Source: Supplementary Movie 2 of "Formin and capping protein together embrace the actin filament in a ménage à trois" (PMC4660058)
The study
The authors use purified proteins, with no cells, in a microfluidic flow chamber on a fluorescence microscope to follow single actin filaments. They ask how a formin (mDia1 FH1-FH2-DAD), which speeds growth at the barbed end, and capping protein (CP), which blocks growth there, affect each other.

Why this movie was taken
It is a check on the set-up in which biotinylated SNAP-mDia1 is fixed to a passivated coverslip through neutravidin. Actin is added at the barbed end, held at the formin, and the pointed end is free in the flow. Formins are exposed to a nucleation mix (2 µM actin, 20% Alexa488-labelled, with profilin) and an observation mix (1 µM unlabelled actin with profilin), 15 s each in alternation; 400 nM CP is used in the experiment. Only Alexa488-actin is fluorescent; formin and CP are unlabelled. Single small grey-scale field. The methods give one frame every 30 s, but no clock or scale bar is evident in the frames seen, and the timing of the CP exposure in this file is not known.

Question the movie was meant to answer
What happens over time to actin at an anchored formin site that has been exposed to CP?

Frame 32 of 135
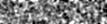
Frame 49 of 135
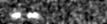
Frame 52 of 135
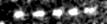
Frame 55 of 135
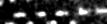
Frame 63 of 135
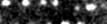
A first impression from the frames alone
The same surface site loses its filament and makes new ones, even after a capping-like arrest. Seen: after the twice-arrested filament vanishes between frames 31 and 32, new rows start at nearly the same place in frames 48, 88 and 105. Each gains about one labelled segment per cycle at its upstream end. Faint adsorbed spots elsewhere keep their positions over many frames, so drift does not produce the match. Inference: the anchored formin probably survived, and the arrested filament left by separating from it rather than by anchor failure. If the arrest was capping, this is what is expected if capping protein ends up with the filament and a bare, active formin stays behind. A regrowing stub or a second close formin is not excluded.

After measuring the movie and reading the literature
Anchored formin regrows filaments after capping-linked loss
One surface-bound formin site loses a filament stalled by what the authors label as capping protein and then makes three more filaments from nearly the same place, which is exactly what the authors made this movie to show and have already plotted.

Actin filaments here grow from their anchored end. A formin fixed to the glass adds subunits, and pulses of labelled actin leave bright stripes that move downstream. Capping protein can stop such an end. The question is which partner leaves with the filament afterwards.

What cannot be tested comes first. Neither formin nor capping protein is labelled, so the film cannot show that one molecule made every filament or that capping protein left with the first. It is one site in one movie.

What is seen agrees with the first reader. The first filament stands still in frames 9-19, advances about 11 pixels, stands still in frames 22-30 and is gone at frame 32. The site then falls to background. New rows start at frames 48, 88 and 105, three of three as described, and agree with one another within 1.2 pixels. A row at frame 132 lies 2.8 pixels off the line and is not counted.

Two measurements weaken the case. The later rows begin 2.5 to 3.7 pixels downstream of the first filament, two to four standard errors, although on the same line. Slower first growth would produce this from one anchor, but that was not tested separately. And the search for a leftover stub, while negative, would miss one dimmer than about 1.5 to 2 noise units; real first segments measure 3.6 to 10. Still, a formin-bound stub should have taken label in the next cycle, and the gaps last 6 to 25 frames.

The row in frames 54-62 looks still, but dim stripes pass downstream one place per frame, so it was growing at a rate that matches the stripe spacing. The same test failed to decide for frames 93-98.

The best explanation remains that the formin stayed and the capped filament left. Its main support is the source paper. Supplementary Figure 7b is a kymograph of this movie with capping, resumption, recapping, detachment and three new filaments numbered. Figure 7a shows nearly all formins renucleating, after release linked to capping (50 filaments) or spontaneous release (27). The movie's own title states the conclusion. A later study repeated the assay after filaments were pulled off.

The renucleated filaments last only 15, 11 and 4 frames, shorter than the tabulated lifetime. Salt, labelled actin and force are known to speed release, and three losses at one selected site support no new claim.

The finding is real, its cautious reading is supported, and it is already published.

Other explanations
1. A second formin a few px away, for at least one row: 8%. For: the 2.5-3.7 px offset of the first filament, neighbours above and below the row, and row 132 being 2.8 px to the side. Against: the line (y) agrees within 0.3 px for 3 of 3 claimed rows, slower first growth predicts the offset, and two rows are never seen starting here together. The uniform-chance figure of about 0.6% per origin assumed a 5 by 3 px box and ignores real formin density, so I give it little weight.

2. Regrowth from a short actin stub after breakage: 5%. For: stubs under about 1.5-2 noise SD would be missed, and the frame 62 filament is bent with pieces left downstream. Against: a formin-bound stub should take label in the next cycle, yet gaps last 6-25 frames; a capped stub could wait longer, chiefly in the first gap.

3. Drift or repeated frames: 1%. No duplicates, later fixed spots hold, but frames 2-31 have no measured fixed spot.

4. Formin replaced by another from solution: 1%. None is supplied in this protocol.

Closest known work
PMC4660058 (source; opened): same movie, same observation, same conclusion, plus population counts. Nothing in the finding is left as new.

PMC5969902 (Cao et al., eLife 2018; opened): anchored mDia1 in the same kind of alternating renucleation test; 74% nucleated again by 500 s, and second renucleations are plotted. It differs in that filaments were lost under pulling force, not capping.

PMC4660045 (2015 companion study; opened): labelled mDia1 and CP together at the barbed end, either leaving. It does not show renucleation at an anchored site in the passages read.

PMC10326068 (twinfilin, formin, CP; abstract only): related chemistry.

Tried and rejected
Frames 54-62 as a further capped arrest: rejected; the same test on 93-98 was uninformative. Stub in the gaps: none found, but injected spots show the test misses anything below about 1.5-2 noise SD. Exact identity of the first origin with later ones: not shown, 2.5-3.7 px offset in x. Row 132 as a fourth renucleation: not counted, 2.8 px off line. Duplicate frames: none. The 5-MAD spot finder missed visible segments and was replaced. Supplementary Movie 1 as control: not applicable. Labelled formin or CP at this site, and renucleation counts over many sites: cannot be run on this small field.

